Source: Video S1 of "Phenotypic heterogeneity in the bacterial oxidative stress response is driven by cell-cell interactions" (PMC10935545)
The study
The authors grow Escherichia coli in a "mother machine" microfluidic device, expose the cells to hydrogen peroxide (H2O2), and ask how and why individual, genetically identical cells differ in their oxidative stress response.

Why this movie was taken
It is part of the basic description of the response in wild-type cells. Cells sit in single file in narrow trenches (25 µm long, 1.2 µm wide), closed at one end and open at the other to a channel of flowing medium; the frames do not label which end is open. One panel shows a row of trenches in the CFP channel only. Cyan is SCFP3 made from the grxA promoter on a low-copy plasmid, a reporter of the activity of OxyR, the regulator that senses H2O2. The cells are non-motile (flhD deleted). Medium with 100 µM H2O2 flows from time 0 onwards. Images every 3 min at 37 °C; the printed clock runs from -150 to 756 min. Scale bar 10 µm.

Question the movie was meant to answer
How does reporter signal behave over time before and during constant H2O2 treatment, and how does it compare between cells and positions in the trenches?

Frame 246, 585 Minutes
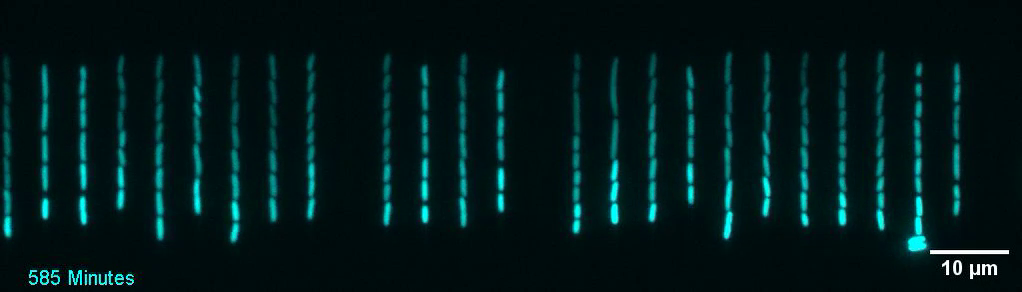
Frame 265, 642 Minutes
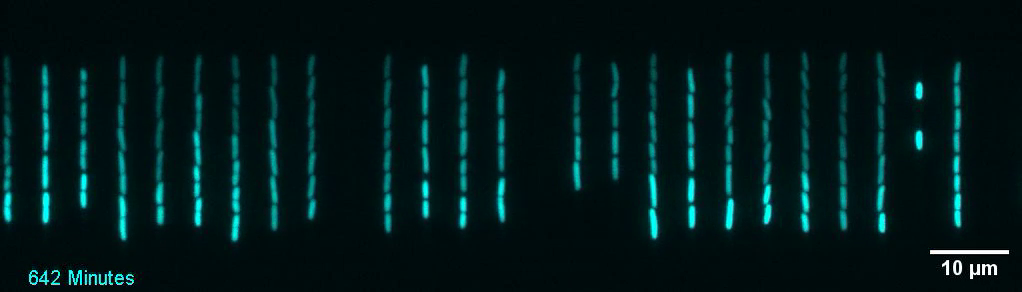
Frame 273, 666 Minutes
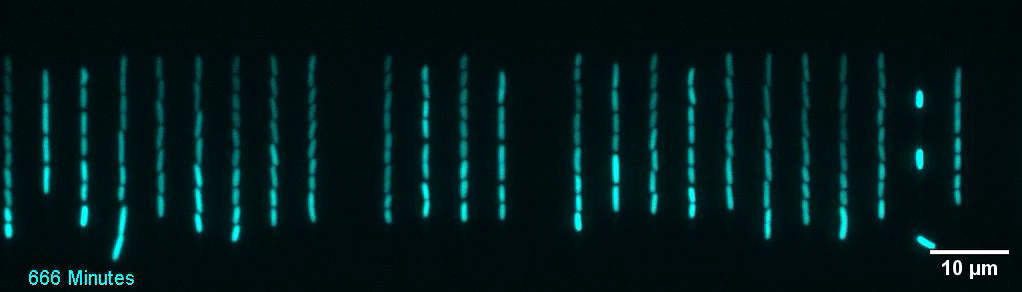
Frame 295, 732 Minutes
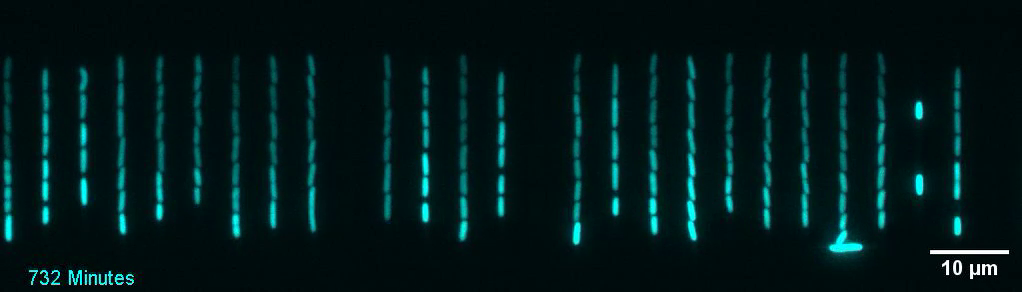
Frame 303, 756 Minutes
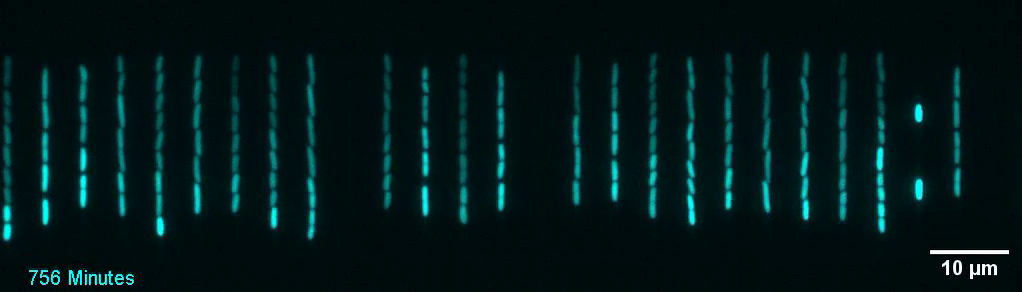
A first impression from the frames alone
The two survivors move apart as if unseen material between them is expanding: possibly non-fluorescent, plasmid-free or dead kin. Frames: the file looks continuous at 585 min. At 600 min it is five fluorescent cells separated by fairly even gaps about one cell long. Two remain by 624 min and both move steadily outward to 756 min while barely lengthening. Read by eye from the contact sheets, both increase their distance from the closed end by nearly the same factor, about 1.8-fold from 624 to 756 min. If they are the two innermost of the five, the step from 600 to 624 min is about 1.4-fold for each, close to the ~50 min doubling of growing files. The expansion later slows. Established: growing cells between two markers move them in proportion to distance from the closed end. Brownian drift should reverse direction, and suction would not obviously scale this way. The reporter sits on a low-copy plasmid, so a plasmid-free cell would be invisible. Inference: the trench may not be empty, and dark cells, slowly growing or swelling, could fill the gaps. The notes' explanation by lost collective scavenging would then weaken, and the two bright cells could be arrested passengers. Limits: only two markers remain after 624 min, and the third of the five cells must have been lost.

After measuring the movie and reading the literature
Unseen springy filler may spread stranded bacteria
After one blocked trench suddenly cleared, the bacteria left inside moved apart in proportion to their distance from the closed end, as if held in an unseen stretchy material, and gaps also sprang open at five blockage releases in three other trenches, although most such releases opened no gaps.

What cannot be tested comes first: there is no phase contrast, matrix stain or constitutive-label channel for this trench. What fills it is inferred.

The motion itself is real, in one trench and two cells. Both survivors increase their distance from the closed end by the same factor, 1.80 and 1.77, between 624 and 756 min. Their positions plot against each other as a straight line (r=0.998) with its fixed point at y=52.9, where most neighbouring files end. Neighbours shift under 2 px; the survivors shift 35 and 79 px.

The start matters more than the reader could see. Cells jammed the mouth from about frame 239-243. When the jam cleared between frames 250 and 251, the five innermost cells kept their order and lengths, while gaps opened between all of them in three minutes. Cells 1 and 2 had been touching at frame 244. Hidden plasmid-free kin therefore could not have been between them then. Such kin remain possible later, but spreading fades to about 6% in the last 36 min, unlike growth. Ordinary files do move in proportion to position by growth (source Fig. 6C), so proportionality alone cannot separate growth from gel.

Does it recur? I counted 3,804 clean frame pairs. Among 13 ordinary files, none of 2,238 pairs opened gaps, including 288 plug releases. Among eight files with set-back innermost cells and deeper gaps, 13 of 1,209 pairs did, and 4 of 30 plug releases did; a fifth release just missed the plug threshold. That gives five release events in three other trenches (501, 691, 957). Against my reading, 26 of 30 plug releases in the class opened no gap, two events I cited before (45, 83) fail the count, two unclassed files (121, 577) also showed gap openings, and I chose the class after looking, partly by gap depth.

A cohesive, compressible filler best joins the sudden gaps, the push-back under plugging and the fading spread (about 65%). Secreted capsule is the likeliest identity (about 45%); debris gel and leakage remain open. Compression is known to switch on E. coli capsule synthesis in a microfluidic chamber, and matrix swelling is known to force biofilm cells apart. New here is only the single-file recoil and spreading.

The reader's idea that unseen material expands is supported; dark kin as that material is disfavoured, not excluded. Lost scavenging is not weakened, since survivors brighten after neighbours leave. Three other movies showed no such spreading, without matched measurement. All seven main figures, the Methods and supplementary legends are silent on it. The deposited mKate2 images should settle the dark-kin question.

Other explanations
(1) Dark growing kin, about 15%: explains proportional motion; ordinary growing files also move in proportion to position (source Fig. 6C). Against: cells 1 and 2 still touch at frame 244 (centres 13.7 px apart, lengths 13-14) and all five are widely spaced at 251, leaving no room for hidden cells at the start; spreading nearly stops. Not excluded after 600 min; the mKate2 channel is the missing test. (2) Debris or DNA gel from dead cells, about 20%: is also a filler; a dead end cell could explain set-back files. Against: no cell between neighbours vanishes at 250-251. (3) Leak or distributed inflow, about 12%: also gives speed proportional to distance, and a 3-min jump on unplugging could be hydrodynamic suction. Against: fading and closed-end anchoring, and 0 of 288 plug releases in ordinary files opening gaps. (4) Brownian drift, about 3%: no reversals; but single arrested cells in mmc3 also stay still, so smoothness does not prove a gel. (5) Stage or focus drift, <1%: neighbours move under 2 px. (6) Survivor growth alone, <1%: a few px of lengthening against 79 px of travel.

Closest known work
Nearest: PMC10746221 (opened): mechanical compression of E. coli in a microfluidic chamber activates Rcs and capsule synthesis. Same: confined E. coli and a route to capsule. Left as new: gaps opening on unplugging, recoil and closed-end-anchored spreading in single-file trenches; capsule itself is not shown here. PMC5569112 (opened): V. cholerae matrix swells osmotically and forces cells apart; same physics, different species, tested genetically. PMC8117528 (opened): E. coli mutants with anchored colanic acid; bulk sedimentation only. PMC5938360 (opened): limits to E. coli growth in mother machines; no hit for extracellular, capsule, debris, spacing or friction. Six searches found no report in mother-machine trenches; other hits not opened.

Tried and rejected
Alternate-cell loss as the origin of even gaps: rejected. Stage drift: rejected. Gap glow as proof of dark cells: inconclusive. Stillness as proof of gel: rejected (mmc3). My earlier 'at least five other trenches': rejected by the systematic count, which supports three. H2O2 as the cause of the set-back: not supported; files 83, 349, 425, 691 and 919 read 5-8 px set back at frames 35-50, before treatment, though signal is dim, ordinary file 311 also reads 5, and 919 reads -1 at frames 56-60. The trench-averaged correlation returned nan; the pooled rho=0.52 uses non-independent points.

